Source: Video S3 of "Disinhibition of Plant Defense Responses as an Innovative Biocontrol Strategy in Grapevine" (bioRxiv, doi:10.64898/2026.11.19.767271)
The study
The authors test sodium butyrate (NaBut, a histone deacetylase inhibitor) and Belvine, a commercial yeast-extract plant defence inducer, alone and combined, for protecting grapevine against pathogens, including the downy mildew oomycete Plasmopara viticola.

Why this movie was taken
It belongs to a set testing whether the treatments act directly on the pathogen, without the plant. Sporangia from infected grapevine leaves were left in water for 1-2 h to release zoospores. Treatment was added (here NaBut, 1 mM final); 2 min later, 20 µL was loaded into a Malassez counting chamber and filmed with a microscope camera at low magnification. No fluorescent marker is described; the straight bright lines are the chamber grid. Single panel. The methods give 1 min per video; frame interval not given, no clock or scale bar printed. Zoospores entering three grid squares per minute were counted. Other videos show a water control, other NaBut doses and Belvine.

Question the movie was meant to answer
How do P. viticola zoospores move in the presence of 1 mM NaBut?

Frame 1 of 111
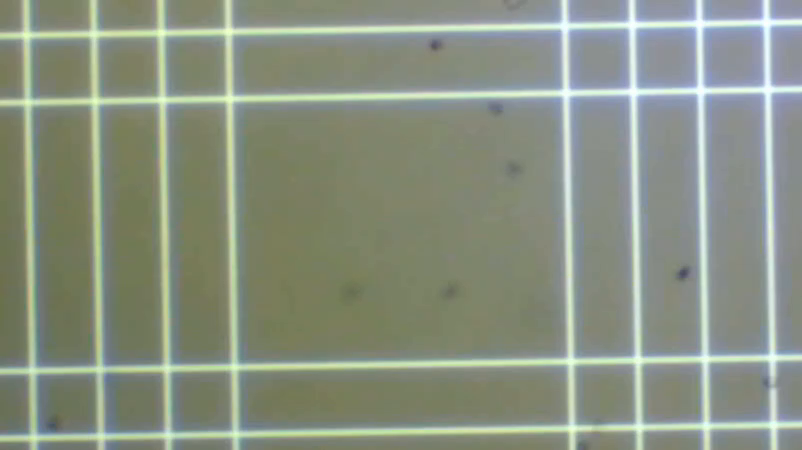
Plasmopara viticola spreads through zoospores, wall-less single cells released from sporangia into water on the leaf. Each normally swims with two flagella, a forward tinsel flagellum and a trailing whiplash flagellum, both driven by dynein using ATP from stored reserves. In the related Phytophthora parasitica both give thrust, the forward one more, and the forward one also does the steering (PMC9068220). On grapevine, zoospores gather at stomata, shed their flagella, build a wall as cysts and send a germ tube into the leaf. Swimming is therefore the step that brings the pathogen to its entry point.

Here the plant is absent, so any loss of swimming would suggest that 1 mM NaBut acts on the pathogen itself. Histone deacetylase inhibition through altered transcription would probably be slow for an effect within minutes; butyrate could also act on metabolism, ions or pH.

The suspension is sparse: about eight small dark bodies, roughly 8 µm across if the narrow grid spacing is the standard 50 µm, are compatible with zoospores or young cysts. Some are sharp and others faint, as expected for cells at different depths in the chamber. Two pale, hollow outlines, one at the top edge and one on the lowest grid line, are possibly emptied sporangia. Flagella are unresolved, and one frame cannot show which cells are swimming, so motility remains open.

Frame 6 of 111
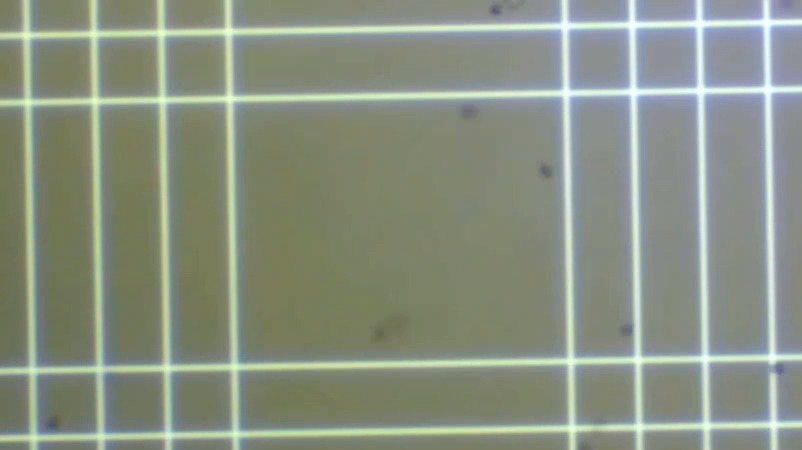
The zoospores are swimming, so 1 mM NaBut has not abolished motility when this clip begins, a few minutes at most after dosing. At least six cells travel smoothly in different directions, most covering about 40-60 µm on the assumed grid scale. In the central rectangle, two neighbours pass in opposite directions, and a second pair below them appears to do the same. Drift in the chamber would carry neighbours together, so the cells are probably propelling themselves, with flagellar dynein still supplied with ATP. Step length varies in unison across cells, pointing to uneven frame spacing rather than bursts of beating; speed cannot be judged without the interval.

One swimmer climbs up and to the right and ends right beside the hollow outline at the top edge. One cell near the right edge advances little and curves. A body at the lower left stays put, possibly a cyst or dead cell. Without the water control, a partial slowing remains possible.

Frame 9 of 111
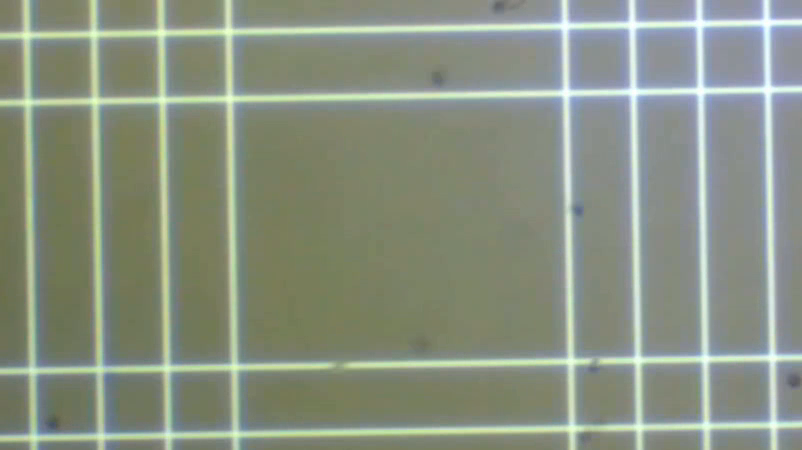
The zoospores keep swimming steadily under 1 mM NaBut. Five cells cover about 25-40 µm on the assumed grid scale, with little change of heading. The overlapping pair in the lower part of the central rectangle has separated, one cell heading toward the left and the other toward the right. This strengthens the case for self-propulsion over bulk flow, and such sustained paths suggest that the flagella still beat in a coordinated way.

Four of these swimmers shorten and then lengthen their steps together, again fitting uneven frame timing. The cell right of the lower swimmers looks rounder, then more oval along its path, probably as an ovoid zoospore rolls, though motion blur could contribute.

The curving cell at the right edge still lags at roughly 15-20 µm. The swimmer that had just reached the hollow outline at the top edge now barely shifts and is partly cut off by that edge, so it has slowed or begun to turn there rather than being stuck from the start. The lower-left body remains immobile. No other swimmer visibly stops, but whether NaBut slows them needs the control.

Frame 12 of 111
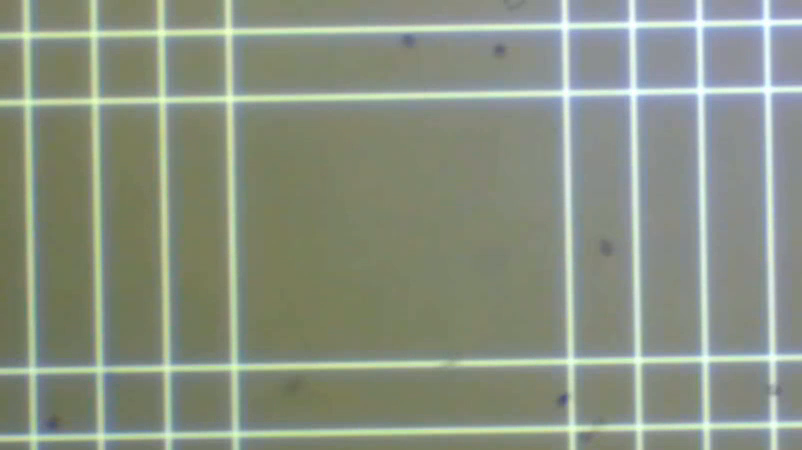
A zoospore that paused swims on under 1 mM NaBut. The cell that had swum up to the hollow outline at the top edge pulls away from it and covers roughly 33 µm on the assumed grid scale, almost straight down, leaving the outline behind. Its first step matches those of the established swimmers, so it recovers full pace at once. It had reached the outline by swimming, so it did not emerge from it, and its departure shows that it neither encysted nor stuck firmly there. A turn at the outline, perhaps after touching it, is the likeliest reading; part of it may have happened beyond the edge of the field.

Five other zoospores hold nearly straight, divergent courses over about 25-40 µm, so motility continues across the group. The curving cell at the right edge still lags at about 15-20 µm. The lower-left body stays put, and another dark body, beside the outline at the bottom, barely moves. Lack of movement therefore remains limited to a few cells, and nothing yet ties it to NaBut.

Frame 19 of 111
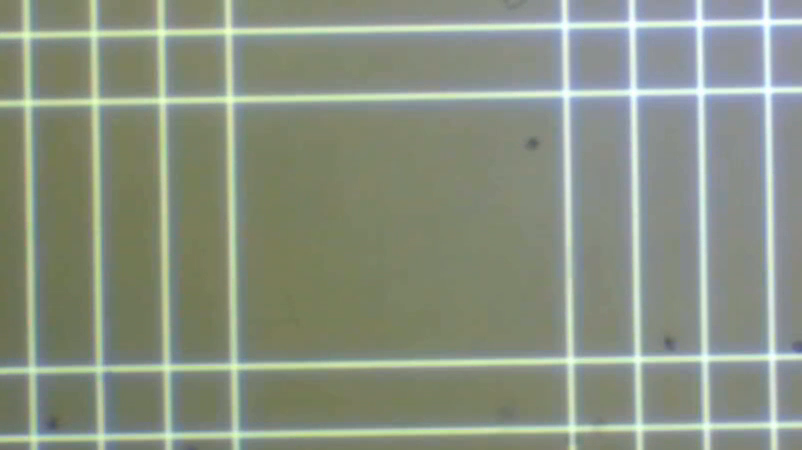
The *P. viticola* zoospores keep propelling themselves under 1 mM NaBut, and the field empties because they swim out of it. One leaves past the top edge and another past the bottom, while a third reaches the bottom edge. Fewer visible cells therefore does not mean lost motility, although departures would affect how many grid entries are counted.

The cell that had lingered at the top continues for about 75 µm into the central rectangle, so its recovery was sustained. Another covers about 85 µm diagonally between the right-hand grid lines. The slow cell near the right edge sweeps through an arc, reversing its sideways heading, and advances only about 37 µm net. Flagella steer such turns in other oomycete zoospores, but uneven beating or contact with the chamber floor could also explain it.

The lower-left body remains immobile. The dark body beside the lower outline is not a fixed one: it creeps about 10 µm to the left and now lies faintly across the vertical grid line, while the outline stays. It is probably a slow or turning zoospore, partly out of focus.

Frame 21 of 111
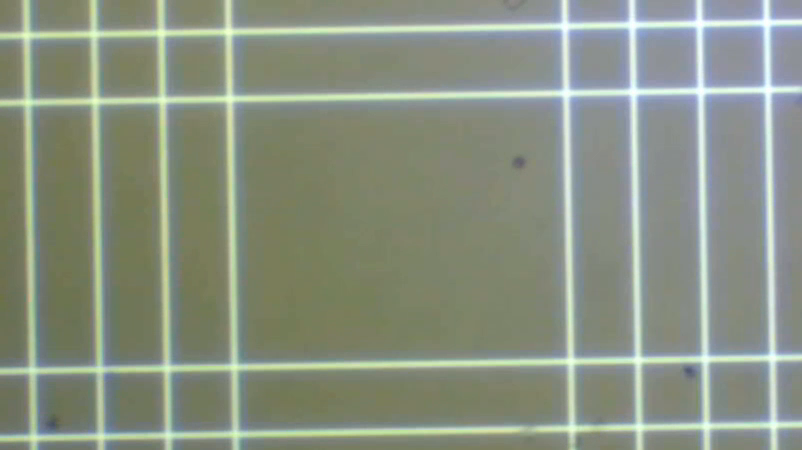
The *P. viticola* zoospores are still swimming under 1 mM NaBut, and one makes the kind of move the assay scores. The diagonal swimmer between the right-hand grid lines holds its heading for about 26 µm on the assumed scale and crosses into the grid square below. Its flagella therefore probably still beat in a coordinated way.

The zoospore that had lingered at the top veers from its downward path toward the lower left and covers only about 18 µm, with a shorter step than the diagonal swimmer each time. It could be turning, swimming partly in depth or beating more weakly; two steps cannot tell these apart. Both cells take a small step and then a large one, again pointing to uneven frame timing.

A faint, out-of-focus body near the bottom, probably a zoospore at another depth, shifts roughly 25 µm down and to the right. The cell at the right edge leaves, while a faint body at the upper right edge may be a new arrival. The lower-left body remains immobile.

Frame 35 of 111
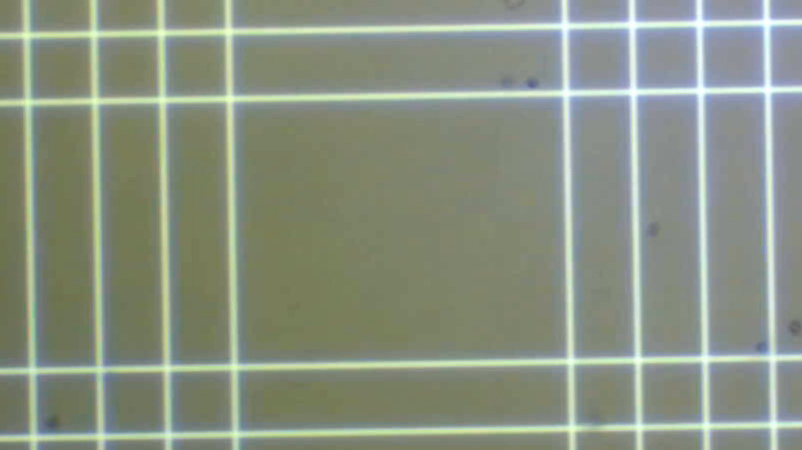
*P. viticola* zoospores under 1 mM NaBut turn and recover their pace, so they still change direction as well as swim straight. The cell that had lingered at the top slows to steps of about 6-10 µm in the central rectangle, reverses, then climbs roughly 95 µm in longer steps. A newcomer from the top edge takes steps of about 24 µm during part of that slow phase, so frame timing cannot explain it. This favours turning over lasting weak beating. In *Phytophthora parasitica* the posterior flagellum stops while the anterior one rotates and steers the cell (PMC9068220); something similar is probable here, though unresolved.

The diagonal swimmer crosses the lowest grid line and overlaps a second dark body at the bottom edge. One cell then heads back up at normal pace and recrosses into the square that swimmer had left. This is probably the same cell turning at an encounter, but the two could have exchanged places. If it is one cell, it can be scored repeatedly, so entry counts reflect turning as well as speed.

The upper-right arrival, now confirmed, swims almost straight for about 145 µm. A cell entering at the right edge arcs back slowly, and the lower-left body stays put. The control is needed to judge whether NaBut alters turning.

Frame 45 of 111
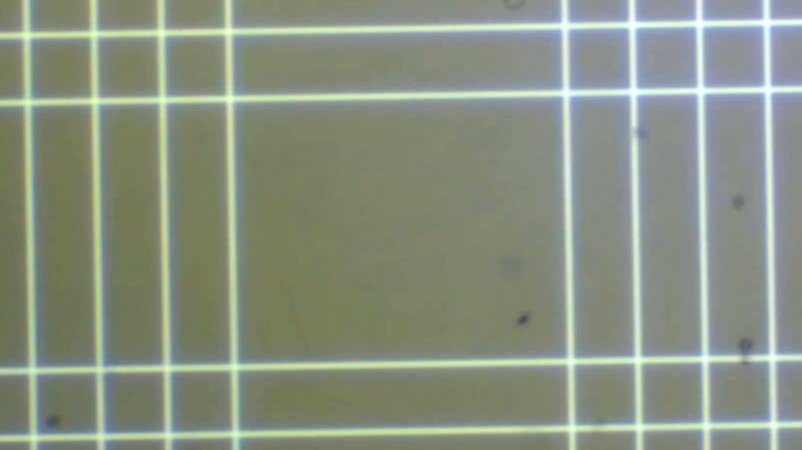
*P. viticola* zoospores still combine sustained runs with turns under 1 mM NaBut. The former upper-right arrival holds a nearly straight course for about 118 µm on the assumed scale, advancing fairly evenly and crossing two grid lines into the central rectangle. One of the pair near the top swims out past the top edge while the other runs about 110 µm to the right, and a new zoospore enters from the right. No general loss of propulsion is apparent.

Near the lower-right grid line, one cell crosses downward, slows, turns and heads back, while its neighbour glides leftward and then almost halts. They now overlap; this could be contact or passage at different depths, and gives no proof of aggregation or encystment.

A blurred body climbs past the straight swimmer and their paths diverge, so motility probably extends through the chamber depth. The lower-left body remains immobile. Any modest slowing still requires the water control.

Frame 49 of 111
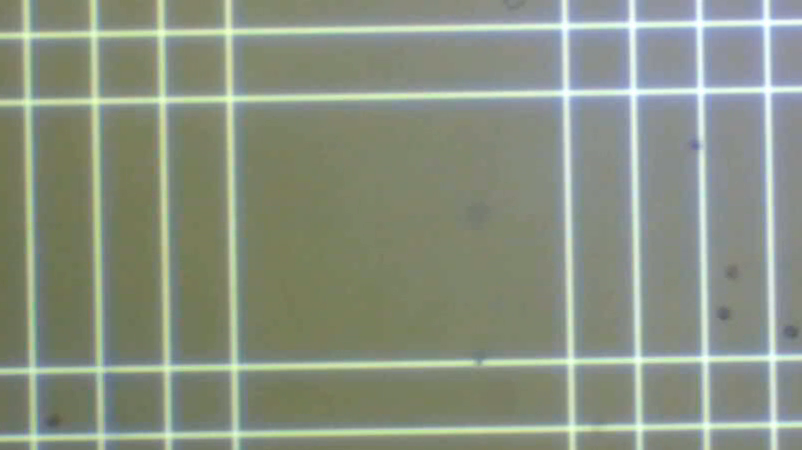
The *P. viticola* zoospores that overlapped near the lower-right grid line separate and swim on, so neither had encysted and they were not firmly stuck together under 1 mM NaBut. One heads right across the grid line, the other up and left. Each covers about 35-40 µm on the assumed scale, and they end roughly 50 µm apart. The near-halt of one was therefore temporary, probably a turn or brief contact that left its flagella able to drive it. Which cell took which path is uncertain because they overlapped.

The other swimmers hold their pace. The straight swimmer and the blurred body advance about 46 µm each on diverging courses, the upper cell runs about 42 µm to the right, and the newcomer descends about 53 µm with a gentle curve. Several steps shorten and lengthen together, again fitting frame timing. Only the lower-left body stays put, so motility remains widespread; whether NaBut reduces it modestly still needs the control.

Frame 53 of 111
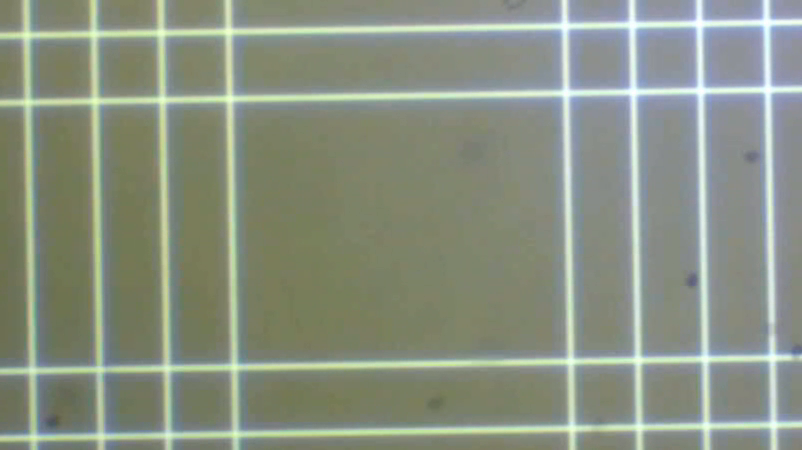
*P. viticola* zoospores under 1 mM NaBut still swim independently, and slowing appears only in single cells. The cell that left the overlapping pair toward the upper left passes the descending newcomer, which goes the opposite way about 20 µm from it on the assumed scale. Flow could hardly drive such close neighbours apart, so flagellar beating remains the better explanation.

Three swimmers keep near-straight courses over about 43-52 µm, and the straight one crosses into the band below the central rectangle. The blurred body climbs about 48 µm and fades, probably moving further from the focal plane.

The pair's other member nearly stalls at the right edge, then creeps downward, about 14 µm net, probably turning, although the edge partly cuts it off. The upper-left-bound member crosses a grid line, then takes a last step less than half the others' length. One step cannot distinguish turning, depth movement or weaker beating. The lower-left body stays immobile.

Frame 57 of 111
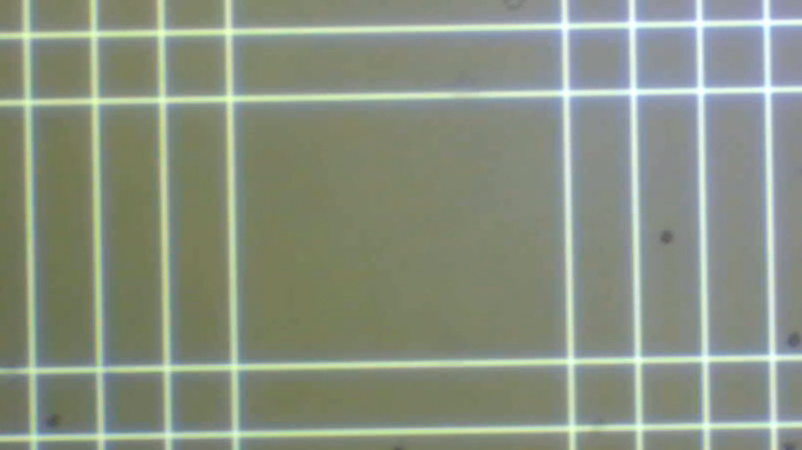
*P. viticola* zoospores are still swimming out of view under 1 mM NaBut, so the falling cell count again reflects departures rather than arrest. The straight swimmer runs about 44 µm on the assumed scale, crosses the lowest grid line and reaches the bottom edge, while the upper cell leaves at the right.

The pair member heading up and left advances about 38 µm. Its earlier short step gives way to steps of 11-12 µm, apart from one small step shared by several cells, so that lapse was brief and does not suggest lasting weak beating. It looks rounder now, but continued swimming argues against a mature cyst; a rolling ovoid cell is more likely.

The faint descending newcomer meets the slow cell at the right edge and overlaps it, then one dark cell shifts slightly upward. Which one is uncertain, and no adhesion is shown. The blurred body climbs about 50 µm and nearly vanishes, while the lower-left body stays immobile. Any modest NaBut effect remains unresolved.

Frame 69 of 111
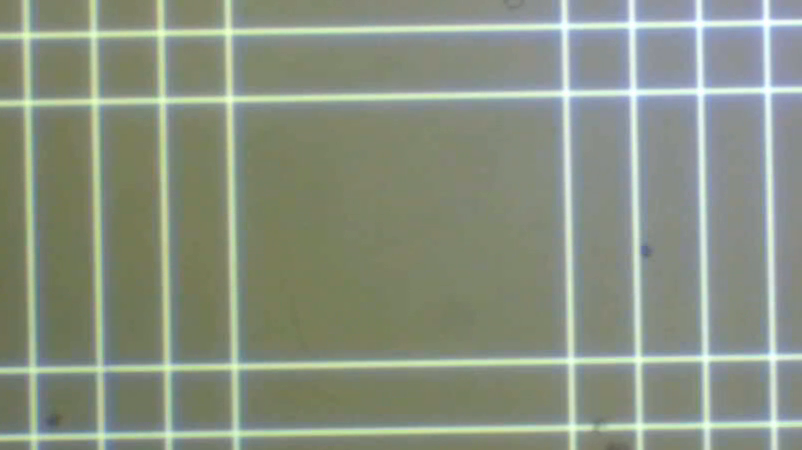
The *P. viticola* zoospores remain motile under 1 mM NaBut, and the one slowing here is tied to a change of course. The up-and-left swimmer climbs about 18 µm on the assumed scale, then creeps 3-6 µm at a time as it reverses. It descends about 21 µm, and then swings left to the nearby grid line. It covers roughly 70 µm of path but ends only about 18 µm from its start, at little more than half the pace of the other swimmers.

Over the same frames, a cell entering at the lower right swims left along the bottom edge for about 140 µm, so frame timing cannot explain the slow phase. Flagellar reorientation is probable, though movement in depth could shorten some steps.

That leftward swimmer passes over the hollow outline on the lowest grid line, taking a full step of about 19 µm to get there, so the outline, possibly an emptied sporangium, does not slow it. Two more dark bodies enter at the bottom edge just below. The right-edge cell leaves, and a very blurred body low in the central rectangle is probably a deeper or shallower zoospore. The lower-left body stays immobile. With so few cells, only the control can show whether NaBut promotes turning.

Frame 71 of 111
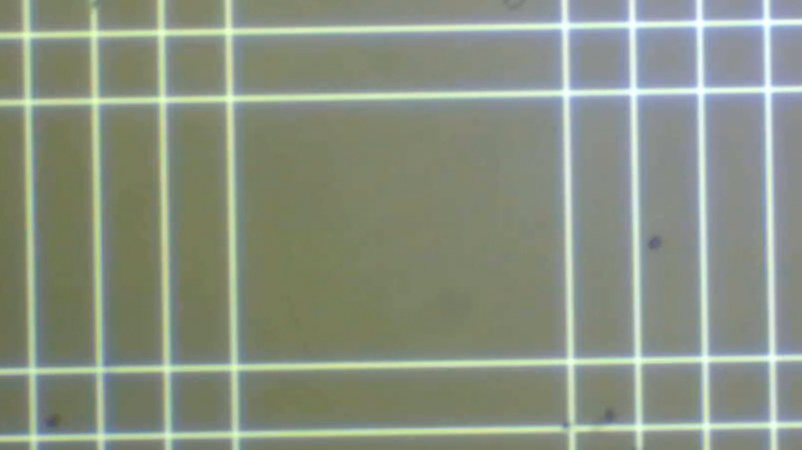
The *P. viticola* zoospore that reversed earlier is still reorienting under 1 mM NaBut. Having swung left to the grid line, it hardly moves at first, then turns back up and to the right by about 9 µm on the assumed scale. It stays dark and compact, but this continued movement argues against a fixed cyst. Slow turning, movement in depth or weaker beating could all shorten such a step.

Two swimmers now diverge around the lower grid line. The leftward one runs on about 24 µm past the hollow outline to the next vertical line, so it was not held there. The other is a newcomer that has risen about 24 µm from the bottom edge and lies just above the line, about 30 µm from the first. A third body stays at the bottom edge and is largely cut off. None of them came out of the outline as far as the frames show.

A small body appears at the upper left edge, possibly a new arrival. The lower-left body remains immobile. Motility persists, without evidence of a NaBut-specific change.

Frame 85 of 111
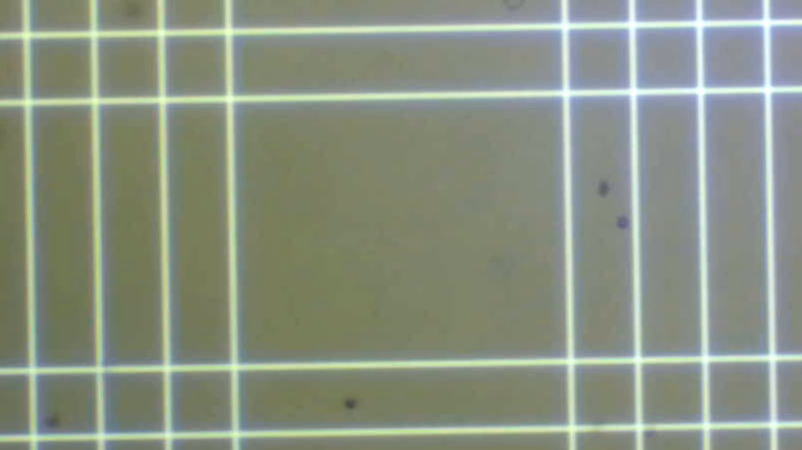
Two *P. viticola* zoospores leave the lower grid line in different directions and swim about 160-170 µm each on the assumed scale, so flagellar propulsion remains sustained under 1 mM NaBut. One goes left and the other climbs. Their steps of 18-46 µm lengthen and shorten together, fitting uneven frame spacing.

The reorienting cell behaves differently. In steps of only 8-18 µm it loops up, right and down, then crosses the vertical grid line and heads upward, at about half the pace of the straight swimmers. The climber passes about 16 µm away, without visible contact. The looping cell then travels the same way behind it; coincidence is sufficient, and attraction is not shown. Its prolonged slow turning could be reorientation, depth movement or weaker beating.

The upper-left arrival is confirmed as a swimmer and leaves at the left edge. The blurred central body moves only about 50 µm, and the lower-left body stays immobile.

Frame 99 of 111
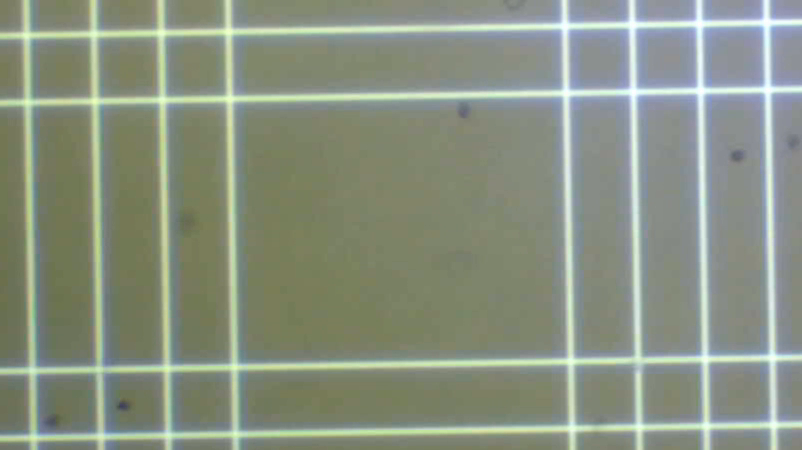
The *P. viticola* zoospore that had looped slowly resumes directed swimming under 1 mM NaBut, so its slow turning did not reflect lasting weak beating. Instead of following the climber, it veers up and to the right and crosses two grid lines, about 100 µm net on the assumed scale. Some of its steps now nearly match those of straight swimmers. The climber runs nearly straight out past the top edge, which further weakens attraction between them.

Elsewhere, the leftward swimmer covers about 170 µm, and a blurred upper-left cell descends about 160 µm, showing fast propulsion at another depth as well. Newcomers descend from the top, glide left along the lower grid line, or enter at the right. The right-hand newcomer reverses its sideways course while climbing, without visible contact, so turning needs no collision here.

The lower-left body stays immobile, and the blurred central body shifts only about 35 µm. Propulsion and steering therefore persist late in the clip; a modest NaBut effect still needs the control.

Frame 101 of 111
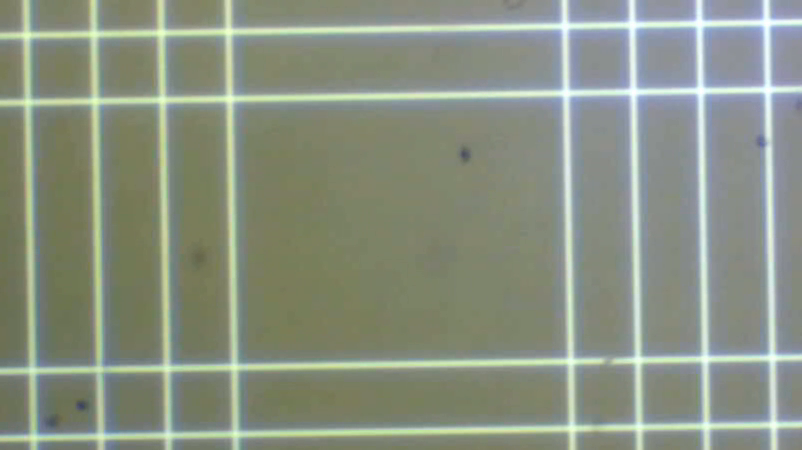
The *P. viticola* zoospores are still propelling themselves near the end of the clip under 1 mM NaBut. The leftward swimmer at the lower left crosses a vertical grid line and advances about 30 µm on the assumed scale, coming within about 25 µm of the immobile body. Two neighbours in the same medium thus behave differently, so the immobility belongs to that one cell, perhaps a cyst, dead cell or attached zoospore, rather than to local conditions.

The cell in the central rectangle descends about 33 µm and the blurred left-hand cell about 27 µm, while another keeps gliding left along the lower grid line. The cell that had looped earlier, still heading up and to the right, covers about 18 µm, then only about 3 µm as it reaches the last grid line on the right. Other steps also shorten, but most much less, so it is probably pausing, turning or moving in depth. One such step does not indicate arrest. The right-hand newcomer climbs along the right edge beside it and is partly cut off.

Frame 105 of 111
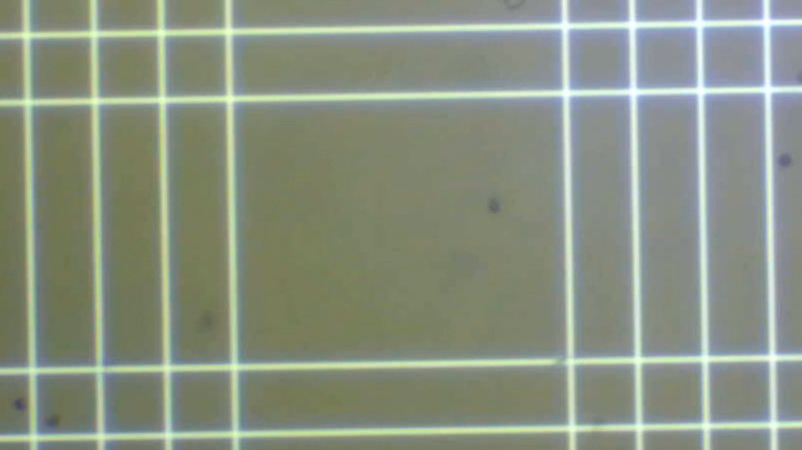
The *P. viticola* zoospores still swim under 1 mM NaBut, and the formerly looping cell that stalled at the right-hand grid line turns once more. It first moves only a few micrometres on the assumed scale, then swings down and right by about 17 µm, leaving its up-and-right course. It ends with a step of about 2 µm while the other swimmers take their longest, so frame timing cannot explain this second lapse. Flagellar reorientation or movement in depth is probable; weaker beating remains possible. Because this is the same individual that looped before, its turning says more about one cell than about the population.

Elsewhere, the leftward swimmer passes about 15 µm from the immobile body and crosses the next grid line. The body does not shift, as expected if it is attached or settled, and the passing cell shows no capture or recoil. The central and blurred left-hand cells descend about 44-48 µm, and the cell gliding along the lower grid line covers about 37 µm and crosses a vertical line. Their steps vary together, so propulsion appears steady. Whether NaBut alters turning still requires the control.

